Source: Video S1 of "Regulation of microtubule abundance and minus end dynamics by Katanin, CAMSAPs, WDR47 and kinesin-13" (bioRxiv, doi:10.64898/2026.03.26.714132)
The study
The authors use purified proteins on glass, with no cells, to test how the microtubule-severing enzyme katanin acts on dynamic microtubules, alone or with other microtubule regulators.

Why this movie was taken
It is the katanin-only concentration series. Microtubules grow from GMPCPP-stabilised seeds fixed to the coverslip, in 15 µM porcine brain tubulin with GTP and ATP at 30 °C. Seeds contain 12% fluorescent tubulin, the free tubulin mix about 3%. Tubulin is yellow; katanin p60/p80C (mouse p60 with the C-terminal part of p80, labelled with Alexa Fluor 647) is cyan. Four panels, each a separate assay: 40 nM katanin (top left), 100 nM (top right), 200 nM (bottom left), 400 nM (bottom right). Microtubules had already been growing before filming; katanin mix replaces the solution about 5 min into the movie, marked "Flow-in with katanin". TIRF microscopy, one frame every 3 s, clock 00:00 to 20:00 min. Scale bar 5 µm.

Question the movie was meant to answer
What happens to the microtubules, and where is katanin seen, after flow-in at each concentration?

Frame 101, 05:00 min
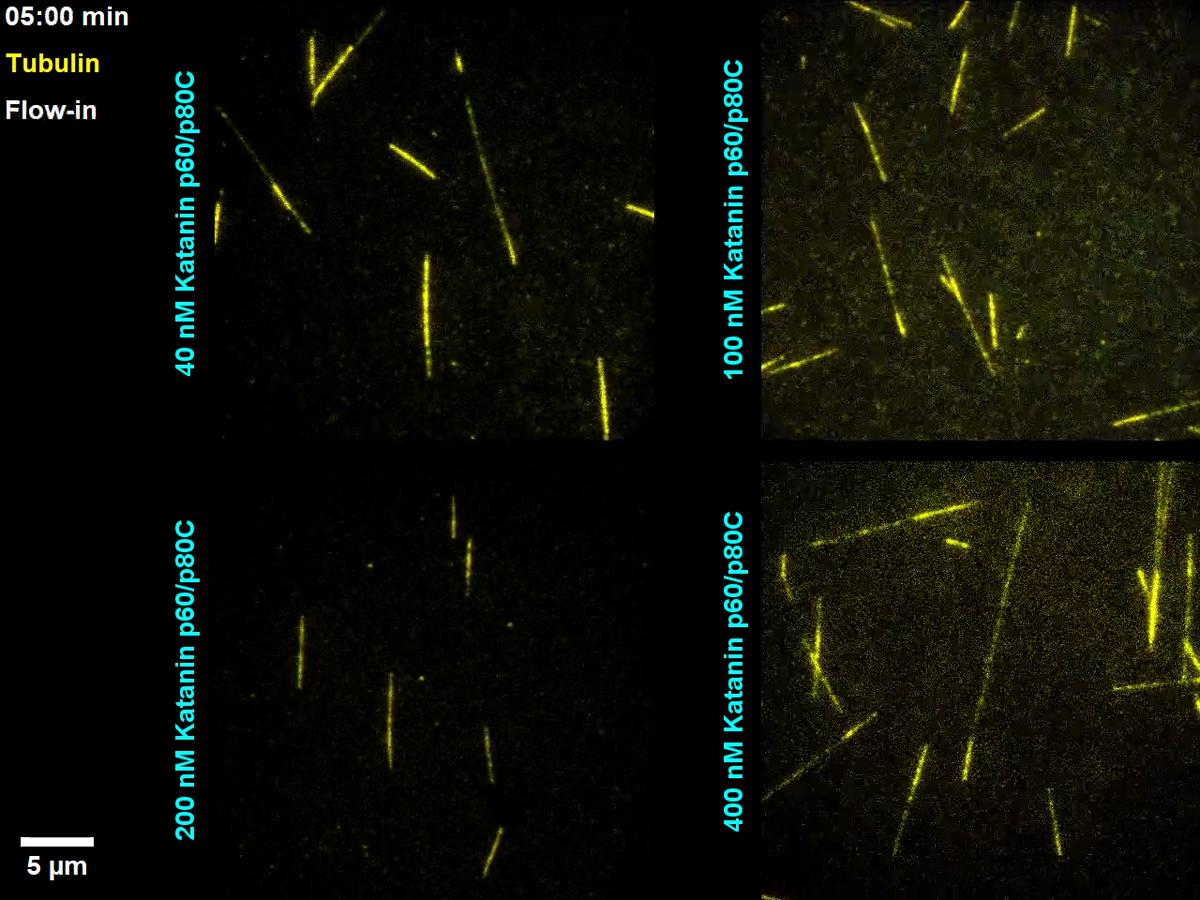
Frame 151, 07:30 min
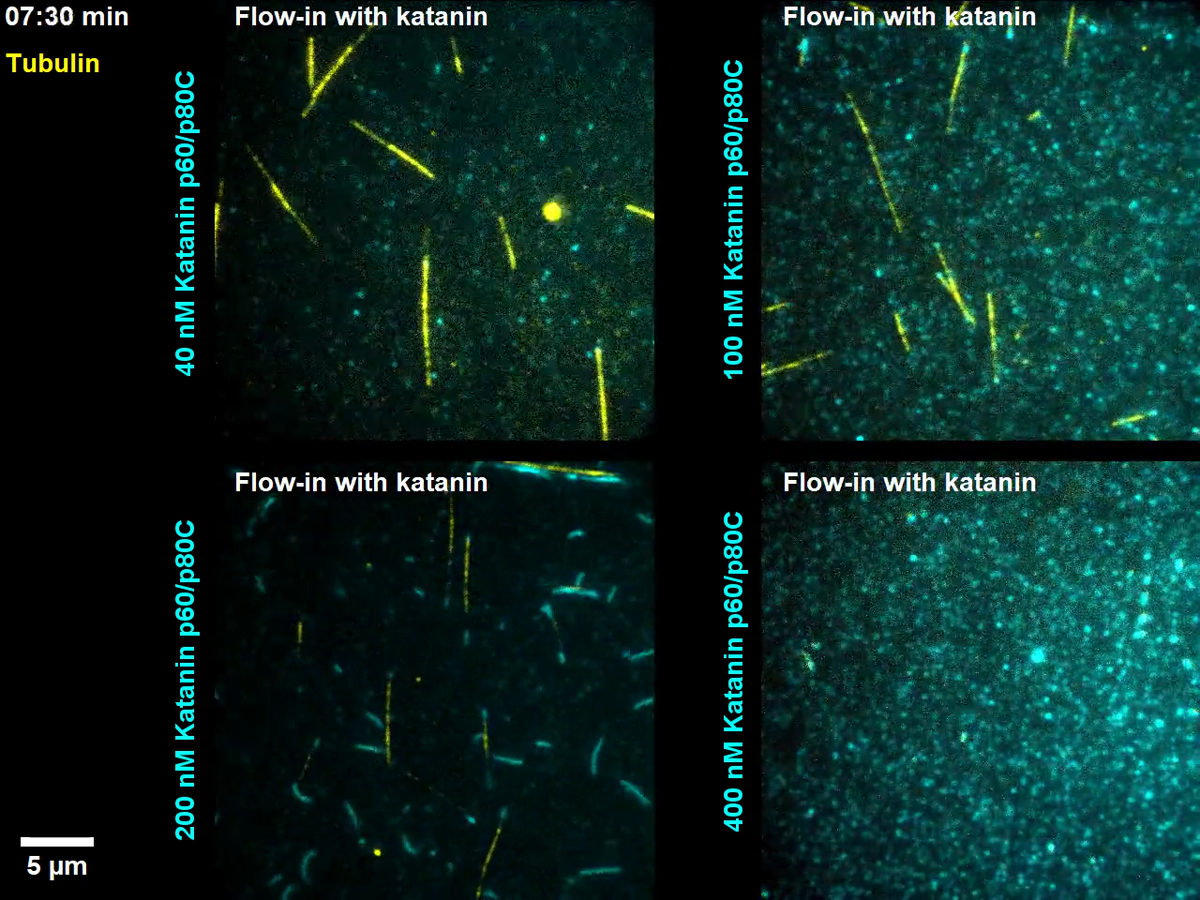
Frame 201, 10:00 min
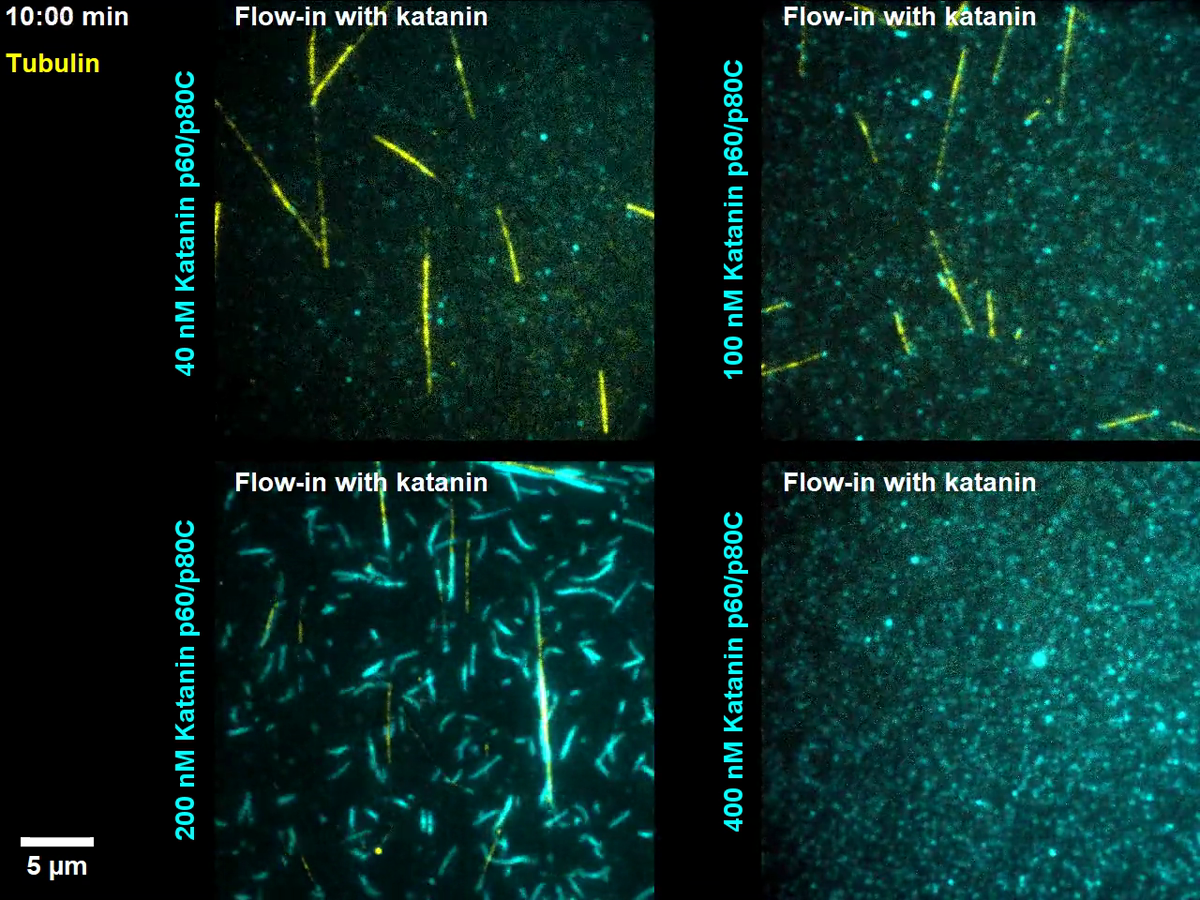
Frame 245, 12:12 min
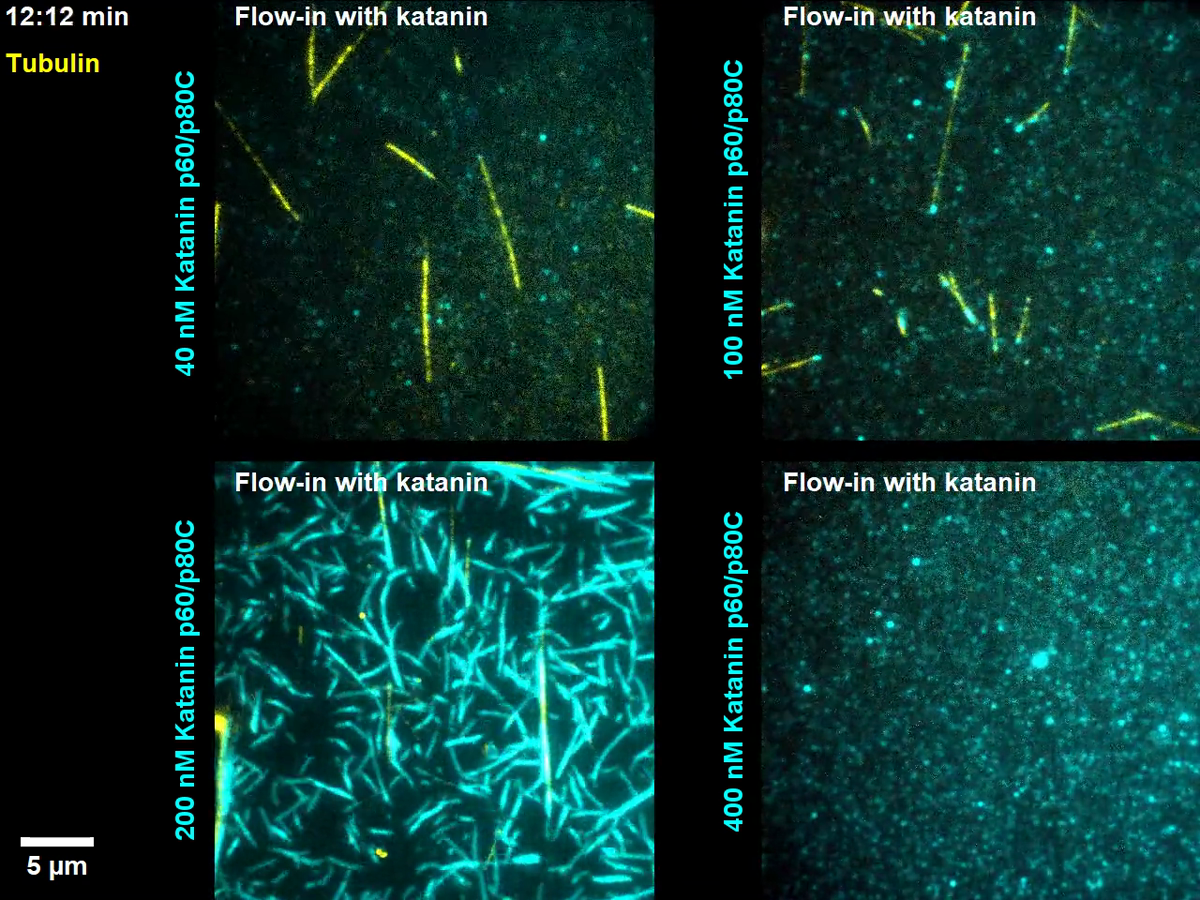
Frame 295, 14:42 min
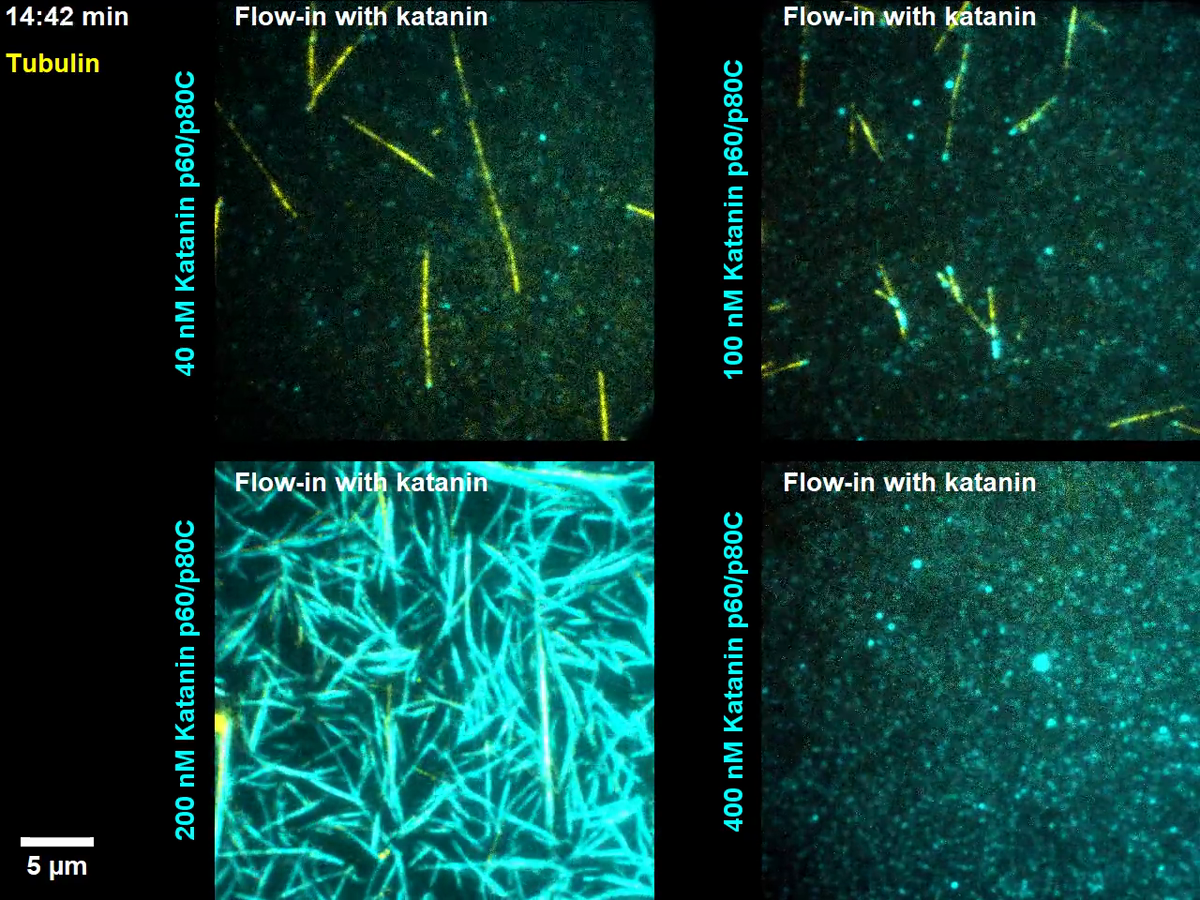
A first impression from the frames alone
Katanin decoration at 200 nM is nearly all-or-none: bare microtubules persist beside heavily coated rods. Seen: from 06:15 to about 12:30 the seeds, thin faint tubulin filaments (a diagonal dotted one around 07:24-09:42) and a slanted polymer that landed beside the left seed carry little katanin. Rods within a micrometre or two are saturated with it. The split is already present at 06:51, when few rods are in view, so local depletion by visible rods is not an obvious cause, though rods in solution could still take up katanin. Known: at 400 nM seeds of the same type become coated, so they can bind katanin. Inference: binding may be cooperative with a threshold, or the rods may have a different lattice (damaged, refilled, curved or not canonical) that katanin prefers. A coat formed in solution before landing is another option. The notes mention poorly decorated seeds but not this two-state pattern across several kinds of polymer.

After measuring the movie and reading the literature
Katanin coats tips and rods, sparing seeds
In one field at 200 nM, all five measured anchored seeds stayed free of detectable katanin while nearby short rods, and the tips of at least three of the measured microtubules, were densely coated with this cutting enzyme.

No test of cause was possible: one field, compressed video, no mutant katanin, and no other movie with this condition. What follows is a description with a preferred reading.

In the first minutes after 200 nM katanin arrives, some polymers are nearly free of it while neighbours are saturated. This holds up. Detected objects in four frames fall into two groups by katanin-to-tubulin ratio (69 repeated detections, Ashman D 7.5), and katanin alone is split too: 19 detections below 20 units, 7 between 20 and 50, 43 above. All five measured seeds show no gain above the colour bleed present before katanin, although background rises to 8-21 units. At 400 nM the same channel sees seeds rise from 12.5 to 96 in about 70 seconds; at 100 nM they stay flat. Weak binding hidden by the dimmer display remains possible, but binding of the relative size seen at 400 nM is excluded.

The first reader treated this as two kinds of polymer. It is also partly two regions of one polymer. On two of five seeds a katanin cap moves outward at 0.21 and 0.37 µm/min with the seed bare behind it; a third has an almost static coated end, and two have only weak or late caps at that end. Three of five carried short-lived coats beyond the other end, and one such extension, on the mid seed, came away by about frame 141. One diagonal filament had a coated tip (+57) and a bare shaft (+2), though that shaft is faint. Other landed polymers look the same by eye.

The best account is preference for ends or for lattice built with katanin present. Cooperativity is only inferred: no bare shaft was seen to convert, katanin falls off gradually behind one cap, and two new extensions were weakly coated. Coats formed in solution may explain many rods. A large landed bundle is mixed.

The paper already sketches this: Fig. 1A shows coated ends, bare shafts and a coated fragment, and Fig. 1D prints bare seeds beside coated rods. The text read neither discusses nor measures it. The nearest opened paper is on SSNA1, which coats new lattice from growing ends and spares seeds and older lattice; katanin action at ends has been argued before. What is left is a quantified example for a severing enzyme. The decisive test is raw katanin per length on seeds, old lattice and new lattice between 100 and 400 nM, with an ATPase-dead control.

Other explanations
(a) Display hides weak binding: this panel has lower background (14 against 53 at 100 nM and 96 at 400 nM, frame 149). For: weak binding cannot be excluded. Against: at 400 nM seed excess roughly equals background, which would predict about +15 on these seeds, and it is absent. The seeds' tubulin is visible, so they lie in the TIRF field. 0.07 as whole cause.
(b) Label fraction (12% seeds, 3% new lattice): inflates the ratio in rods up to about four-fold, but katanin alone is also split. 0.05.
(c) Coats formed in solution before landing: fits the arrival of many rods and was not excluded; does not explain moving caps on 2 anchored seeds. 0.2.
(d) Nucleotide preference, GDP lattice over GMPCPP seed: fits 5 of 5 seeds; against it is one faint shaft, which is thin evidence. 0.13.
(e) Local depletion: seeds are bare before rods are numerous, and coated and bare parts adjoin. 0.03; bulk depletion could still contribute.

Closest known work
Nearest opened: PMC8798045 (SSNA1, eLife 2021; passages). Wash-in TIRF assay: stretches form on lattice newly grown in SSNA1's presence, starting at growing ends, at both ends; low, similar signal on GMPCPP seeds and old GDP lattice; cooperative binding; curled polymers. Differs: a stabiliser, not a severase. Left as new: the same kind of spatial partition for katanin p60/p80C in one field, with a bare-to-coated change of seeds between 200 and 400 nM.
PMC6618852 (katanin depolymerisation, 2019; passages): argues for katanin binding and removing dimers at ends of stabilised microtubules; no coated new polymer beside bare seeds in what was read.
Abstracts only: PMC3521757 (spastin versus katanin binding), PMC13128492 (tau envelopes).
Not found and not read: the 2017 ASPM-katanin paper cited for earlier p60/p80C severing; it could contain the same pattern.

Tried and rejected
Straight kymograph lines missed tilted seeds, replaced in checks. Dark seeds in blue are compression, not katanin exclusion. A claim that a pre-katanin GDP extension on the right seed stays bare was dropped: no tubulin was there before flow-in, and katanin was +42 at 138-146; behaviour of pre-existing GDP lattice is therefore untested. Growth of the diagonal filament is not claimed: it appeared too fast for polymerisation and probably landed. One script gave no output, rerun as a check. Plus or minus identity of ends is unknown.

